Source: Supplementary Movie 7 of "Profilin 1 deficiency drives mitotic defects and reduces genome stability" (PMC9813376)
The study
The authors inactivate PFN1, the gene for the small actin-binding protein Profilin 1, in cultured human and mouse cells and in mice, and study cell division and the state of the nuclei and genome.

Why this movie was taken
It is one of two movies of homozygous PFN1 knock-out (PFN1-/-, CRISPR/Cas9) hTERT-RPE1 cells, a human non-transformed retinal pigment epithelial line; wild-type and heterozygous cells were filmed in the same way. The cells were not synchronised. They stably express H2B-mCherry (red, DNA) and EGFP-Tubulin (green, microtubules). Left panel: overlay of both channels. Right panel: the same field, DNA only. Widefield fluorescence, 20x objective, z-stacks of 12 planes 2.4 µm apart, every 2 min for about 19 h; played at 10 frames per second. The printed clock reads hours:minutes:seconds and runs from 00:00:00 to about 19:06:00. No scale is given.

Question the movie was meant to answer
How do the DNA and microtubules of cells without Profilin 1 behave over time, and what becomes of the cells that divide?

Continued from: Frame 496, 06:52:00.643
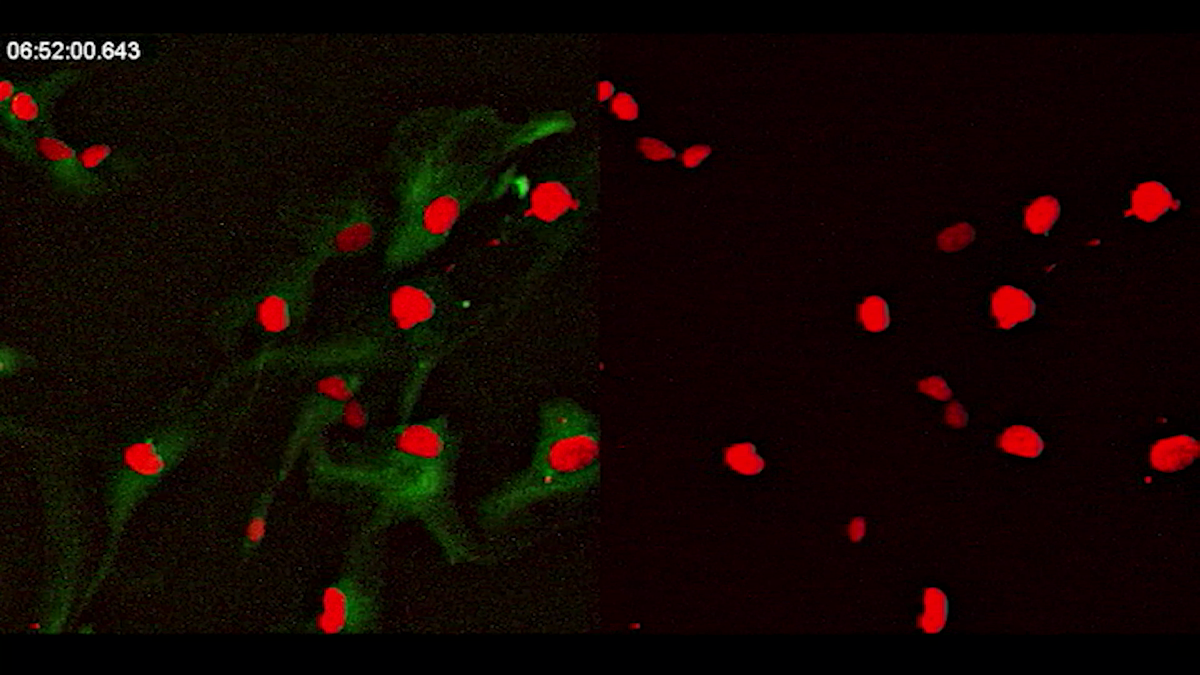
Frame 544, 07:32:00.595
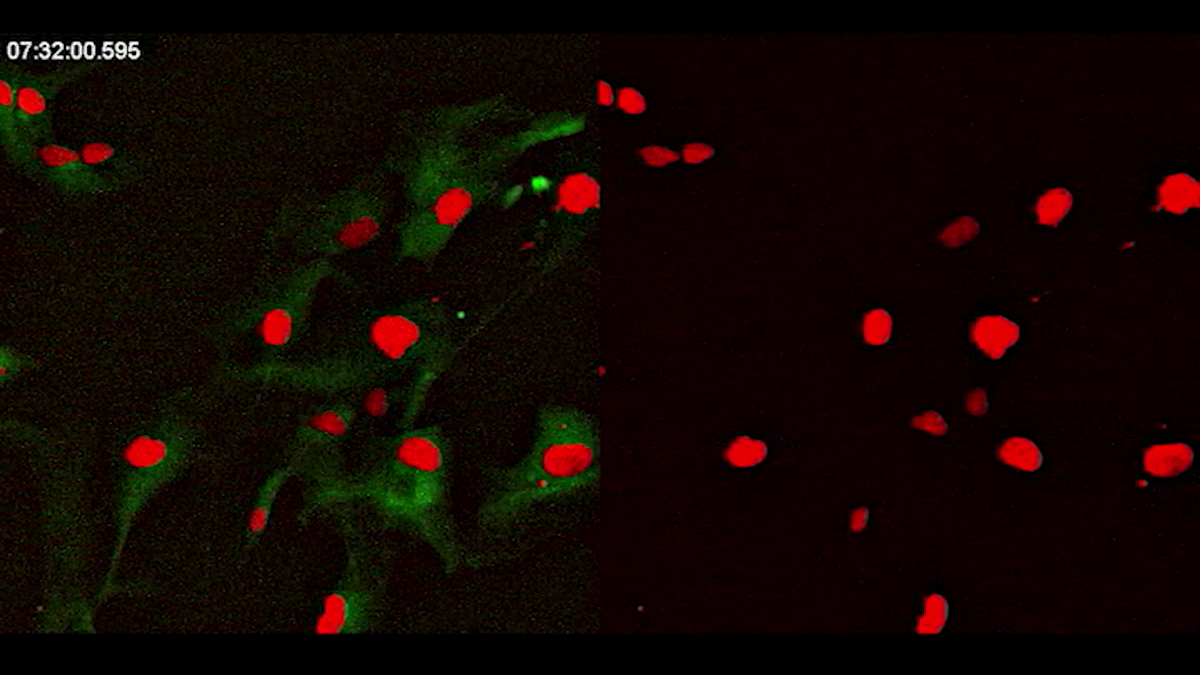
The two daughters of the long-rounded cell keep crawling apart, but the gap between them now opens mainly in the middle. The sister nuclei separate by about another third, while the distance between the two H2B specks roughly doubles and each speck stays about as far from its own nucleus. The bridge is therefore yielding in its middle while its ends stay slack. Other RPE1 bridges stretch unevenly in this way before they break, and break in the taut part [PMC7347108]. No H2B thread is now detectable between the specks, and the lower one shortens at about 07:22 as the gap widens faster, so the middle has thinned greatly or snapped; DNA too faint to see could still join them. The lower speck has a fine tail pointing toward its partner, as pulled chromatin would. The lower nucleus also bulges on its side away from the bridge, so tension along the bridge alone cannot explain its shape.

The two small, touching nuclei beside the tiny cell's neighbour separate as the dimmer one, the daughter's, slides past the other. They were therefore neighbours in contact, not fused. The large-nucleus cell keeps its micronuclei, and no new mitosis is visible.

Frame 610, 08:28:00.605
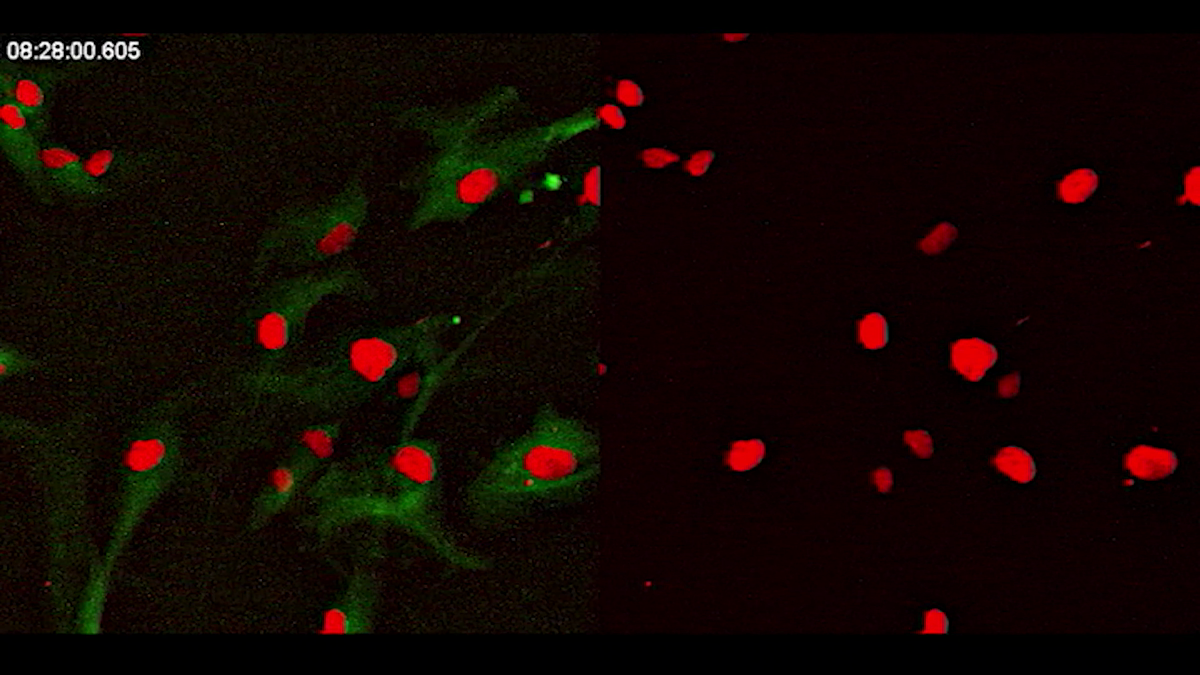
The daughters of the long-rounded cell keep migrating apart, and their H2B specks behave like the torn or very thin ends of a chromatin bridge. As the nuclei separate, most of the added distance again opens between the specks, while each stays roughly as far from its own nucleus. The lower speck draws out into a fine streak aligned with its partner and follows its nucleus. That shape suggests tension, so a thread too poor in H2B to see may persist; a recoiled end would be expected to shorten, though chromatin caught in a trailing process could also stretch.

The tiny cell's lower daughter reverses course: its nucleus crosses more than half the gap to the neighbour's brighter, lobed nucleus, as its drawn-out body shortens. Its sister, the dimmer nucleus, moves away beside the bulged large nucleus, so the sisters' spacing grows by about a third. The lower daughter is thus crawling toward a neighbour, and nothing visible pulls the two sisters together.

Micronuclei persist in the large-nucleus cell, and no new mitosis is visible.

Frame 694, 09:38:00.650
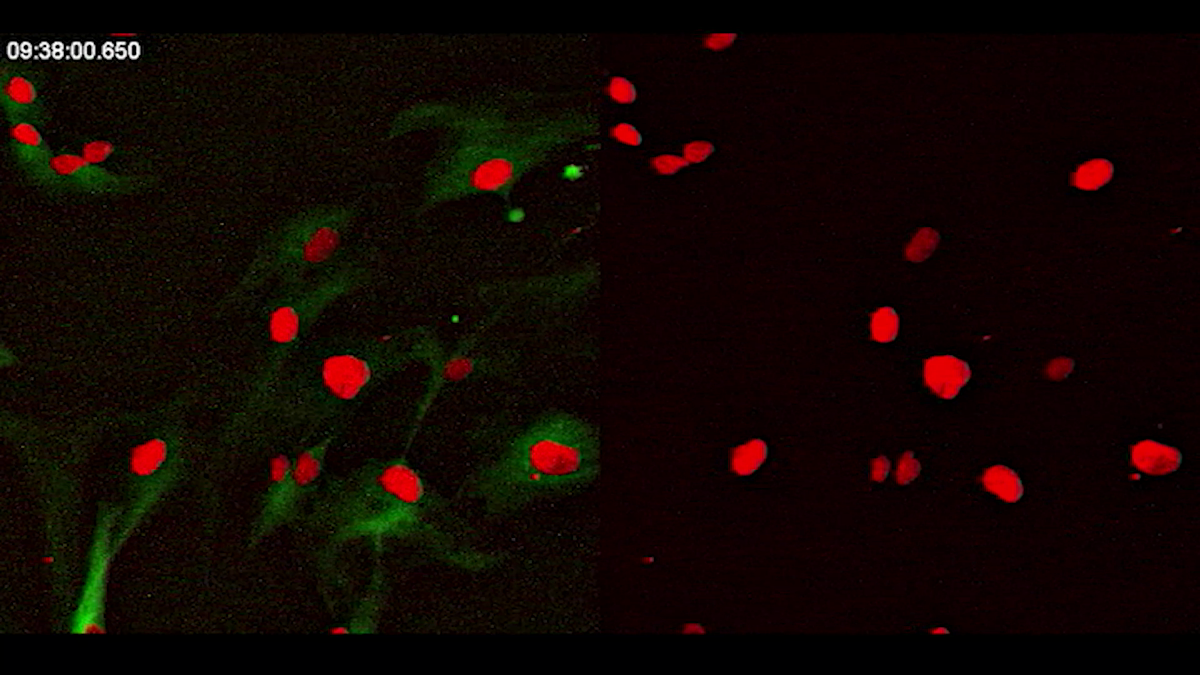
The tiny cell's lower daughter and the neighbour's lobed nucleus come together, ending side by side within what looks like one narrow tubulin-positive body. Their spacing roughly halves, mostly as the lobed nucleus moves down. They come from two different cells, so this is close packing of neighbours: tubulin in flattened, overlapping cells does not show the membranes between them, and nuclei side by side need not mean a binucleate cell. The true sister, the dimmer nucleus, goes the other way into a thin process beyond the bulged nucleus, and the sisters' spacing grows by about another third. They look like two independent cells over four hours after anaphase, which supports completed cleavage.

The long-rounded cell's daughters keep separating, and the upper nucleus leaves the field. The lower H2B streak shortens while trailing its nucleus at about the same distance, as the gap between specks grows by about half. That fits a released, broken bridge end better than a stretched thread, although the upper speck remains elongated.

Micronuclei persist in the large-nucleus cell, and no new mitosis is visible.

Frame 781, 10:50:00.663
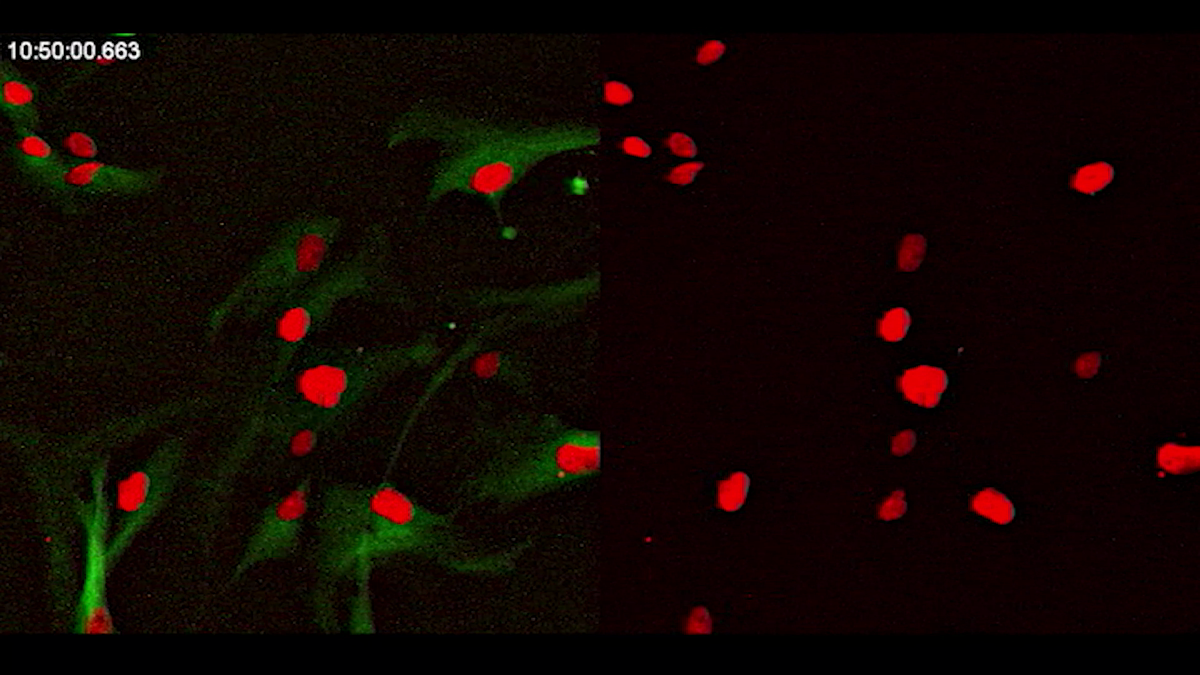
The tiny cell's lower daughter and the lobed-nucleus neighbour slide past each other and part, as two motile cells do. The daughter's smaller nucleus climbs past the lobed one as that one moves down. They stay in contact until about 10:12, then separate to more than twice their earlier spacing. Most of the tubulin-positive body stays with the lobed nucleus, so that body is the neighbour's, while the daughter moves toward the bulged large nucleus, the way its sister went earlier. I see no tubulin thread between the sisters.

The remaining H2B streak near the bulged nucleus shrinks to a faint dot while following it at nearly constant distance, as expected of a released, broken bridge end. The upper speck leaves the field. The bulged nucleus stays lobed almost nine hours after mitotic exit, so its deformity outlasts any visible pull from the bridge.

The large-nucleus cell crawls toward the field edge, still with a micronucleus. No new mitosis is visible.

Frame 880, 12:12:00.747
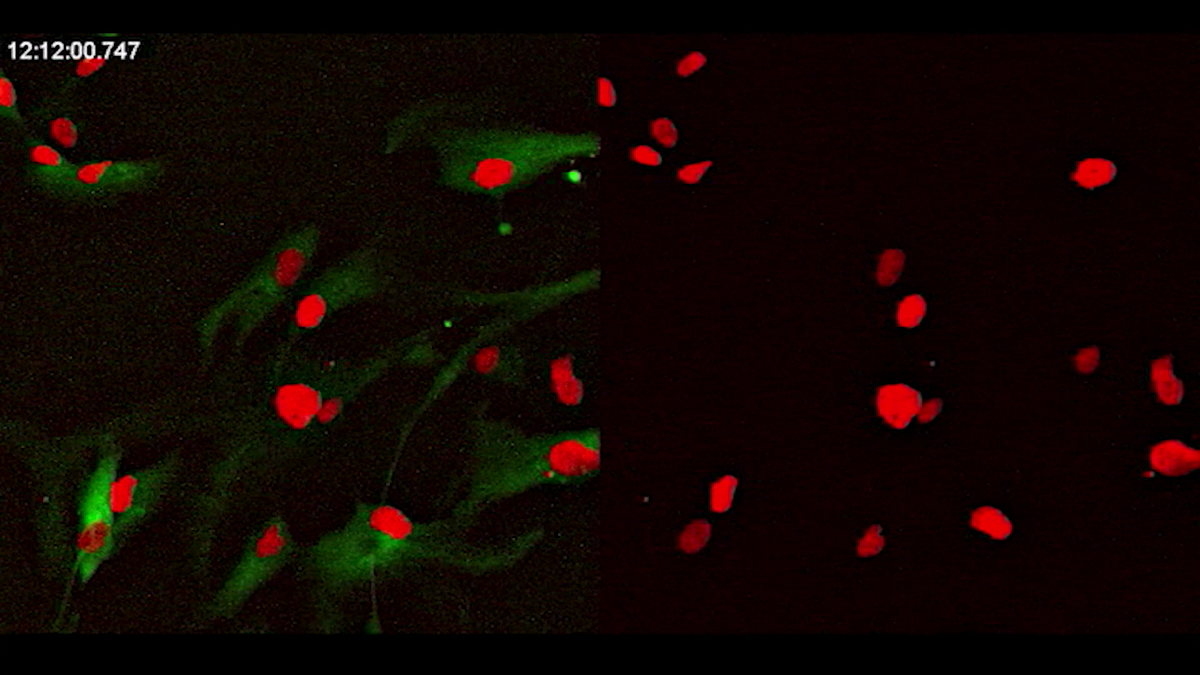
The tiny cell's lower daughter and the lobed neighbour keep going separate ways, each with its own route and outline. The neighbour travels off with its tubulin-positive body, while the daughter's smaller nucleus swings around the bulged large nucleus and ends against its side, so their spacing roughly doubles. The smaller nucleus keeps its own outline, so this is contact or overlap between cells, with no sign of nuclear fusion. In the corner, the two nuclei of the cell that divided there now sit in separate tubulin-positive bodies joined only by a thin strand, so that division probably gave two daughters.

The bulged nucleus shifts, and its H2B dot moves with it at almost the same offset. That suggests a chromatin fragment carried inside this cell, probably now a small micronucleus, rather than material still held by the departed sister.

The brightest tubulin cell pulls its long strand into a compact spindle shape, leaving a thin tail as its nucleus advances to a neighbour's. Its H2B shows no condensation, so this looks like migration with rear retraction. A waisted nucleus enters near the large-nucleus cell, which still has H2B bodies beside its nucleus. No new mitosis is visible.

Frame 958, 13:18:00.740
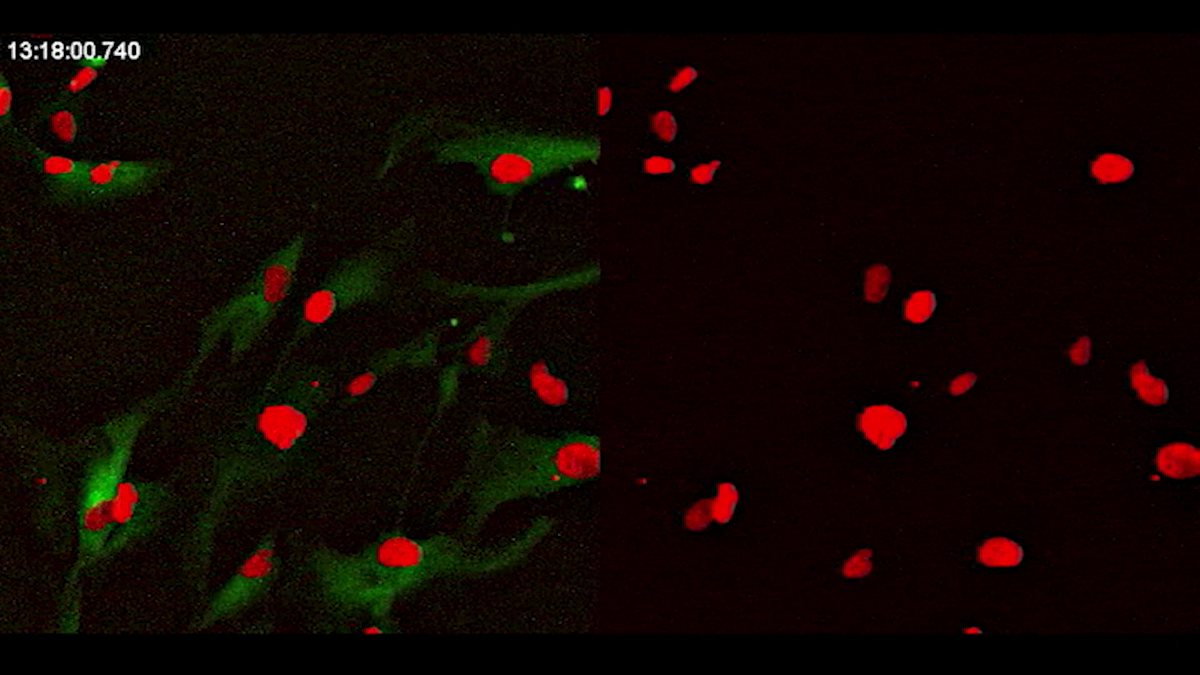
The tiny cell's lower daughter pulls away from the bulged large nucleus beside it, confirming that their earlier contact was two neighbouring cells meeting, not fusion. Its nucleus becomes narrower as it leaves, nearly tripling their spacing along a faint tubulin-positive process, so the cell is probably squeezing along a thin extension. The path leads toward its sister, the small nucleus ahead, and the sisters' spacing falls by about a quarter. Following the same track is the simplest reading; a leftover bridge is possible, but none is visible. The lobed neighbour crawls the opposite way.

The bulged nucleus shifts while its H2B dot keeps almost the same offset, further supporting a chromatin fragment carried within that cell. Its outline stays lobed more than eleven hours after mitotic exit.

The brightest tubulin cell extends a new process away from its tail, and its nucleus slides against its neighbour's until they overlap. Their different H2B brightness suggests separate cells stacked together. The waisted nucleus keeps its constriction, and the large-nucleus cell still has a probable micronucleus. Migration continues without Profilin 1, but no new mitosis is visible.

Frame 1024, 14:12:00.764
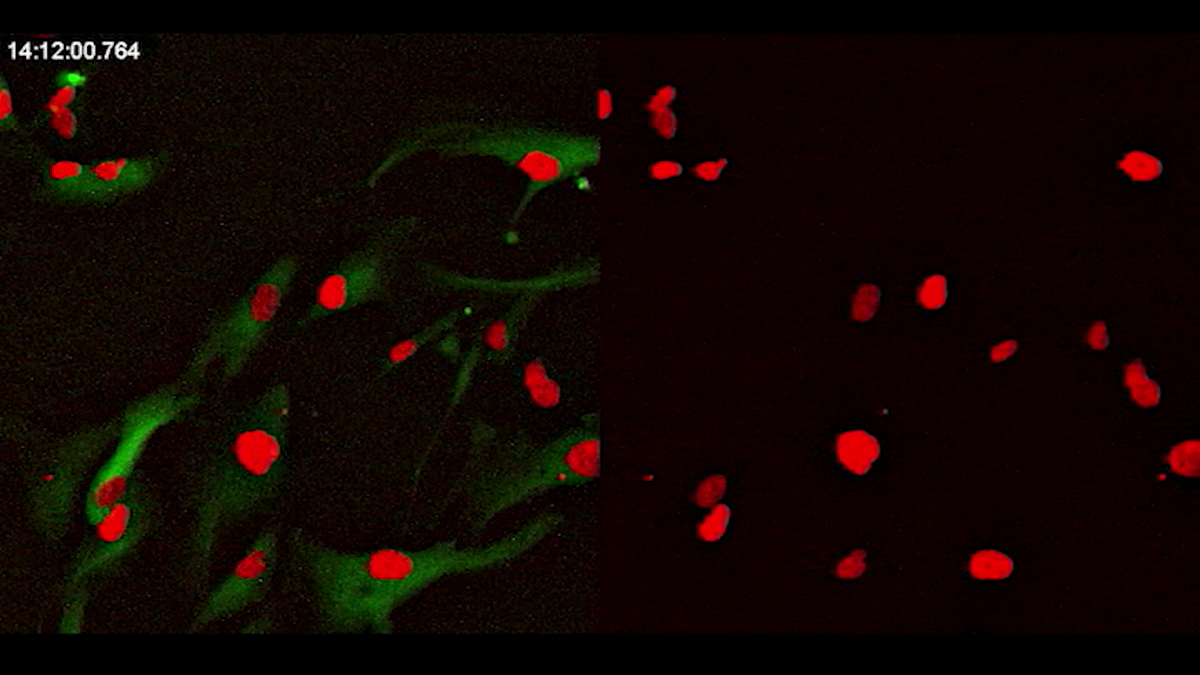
The cells stay in interphase and keep migrating past one another. The brightest tubulin cell and its neighbour now uncouple: the neighbour's brighter nucleus slides down past the dimmer one until they barely touch, each keeping its H2B brightness and outline. That supports two stacked cells, not a binucleate one.

The bulged nucleus shifts away from the smaller nucleus, which keeps crawling along its thin process. Its H2B dot follows at nearly the same offset and stays at the margin of its tubulin-positive body, again fitting a micronucleus. The nucleus looks somewhat rounder, so part of its deformity may depend on cell shape.

In the cell near the upper field edge, the advancing nucleus develops a point on its trailing side while a thin tubulin process remains behind. Interphase pulling by the cytoskeleton probably distorts it, so not every misshapen nucleus need come from faulty mitosis. A compact tubulin-bright body without visible H2B appears beside two converging nuclei in the corner; a fragment or a rounded cell edge is possible. No new mitosis is visible.

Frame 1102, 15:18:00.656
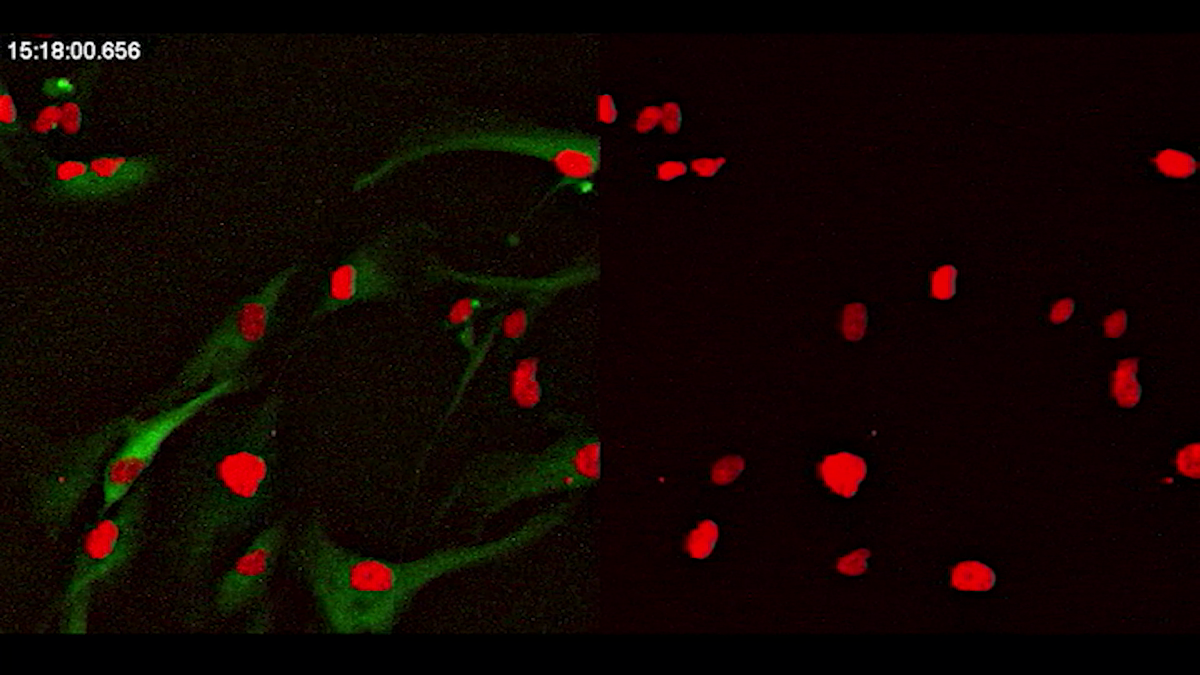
The cells remain in interphase and keep migrating, and their encounters continue to sort stacked neighbours from truly multinucleate cells. The brightest tubulin cell pulls its rear into a point and moves off, so its nucleus and its neighbour's, barely touching before, now sit in separate tubulin-positive bodies, clear evidence of two cells.

The tiny cell's lower daughter keeps leaving the bulged nucleus and closes on its sister, the small nucleus ahead, to little more than half their former distance. Its nucleus broadens on arrival, so its narrow shape in transit was probably reversible squeezing. The bulged nucleus's H2B dot still follows at a nearly fixed offset, as a micronucleus would.

The two corner nuclei turn around each other while touching; they arrived from different places, so they are neighbours. Below them, two nuclei, one pointed, lie close inside what looks like a single tubulin-positive body. They too came together from separate cells: the unpointed one traces back to a daughter of the corner division, the pointed one to a cell beside it. This is overlap, not a binucleate cell. The cell near the upper edge advances while its side process thins to a thread, probably retracting. No new mitosis is visible.

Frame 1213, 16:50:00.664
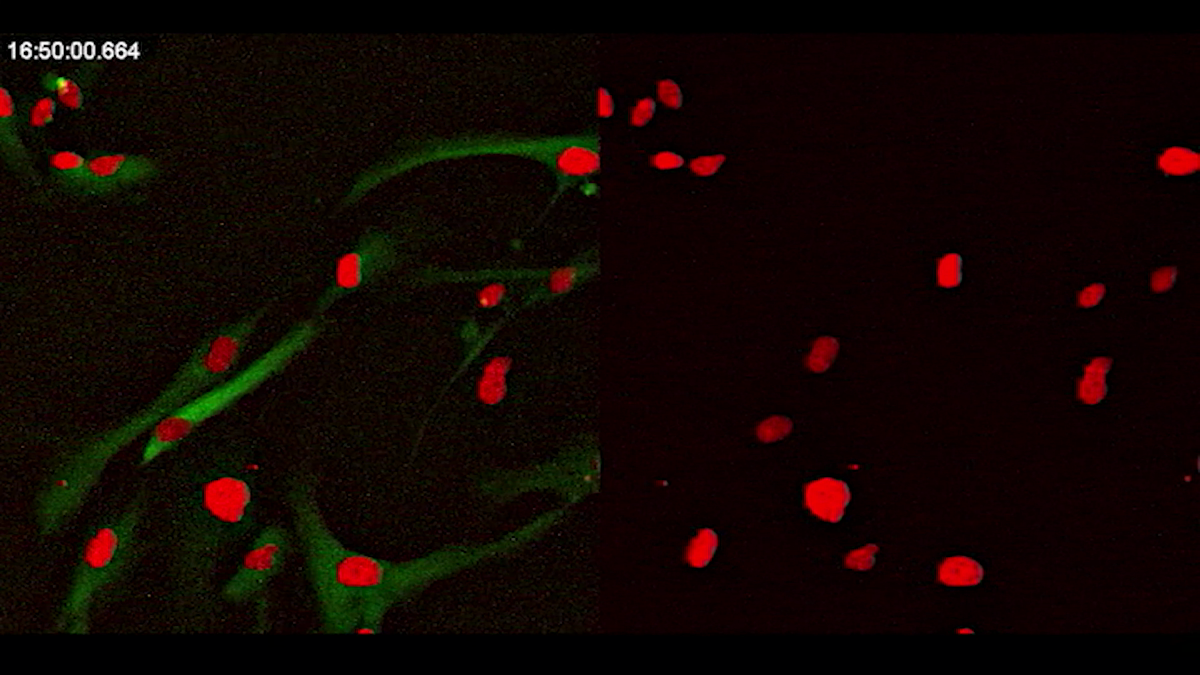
The cells stay in interphase and keep migrating. The brightest tubulin cell stretches into a narrow front with its nucleus near the pointed rear, and it slides alongside a dimmer cell whose nucleus moves the opposite way, more than halving the nuclear spacing while both bodies stay distinct. Elongation and rear retraction, which normally need actomyosin, therefore persist without Profilin 1, perhaps through other actin-supplying routes.

The two touching corner nuclei part cleanly, as expected of neighbours that had only met. The pair below stays close in one tubulin-positive area, still best read as two overlapping cells because its nuclei arrived separately.

The largest nucleus moves with its H2B dot, which draws about a fifth closer yet stays separate, as a micronucleus might. Another probable micronucleus trails a nucleus leaving the field. The tiny cell's two daughters advance in the same direction, the upper one pulling ahead again along a tubulin-rich process, while the elongated nucleus below them keeps its waist. No new mitosis is visible.

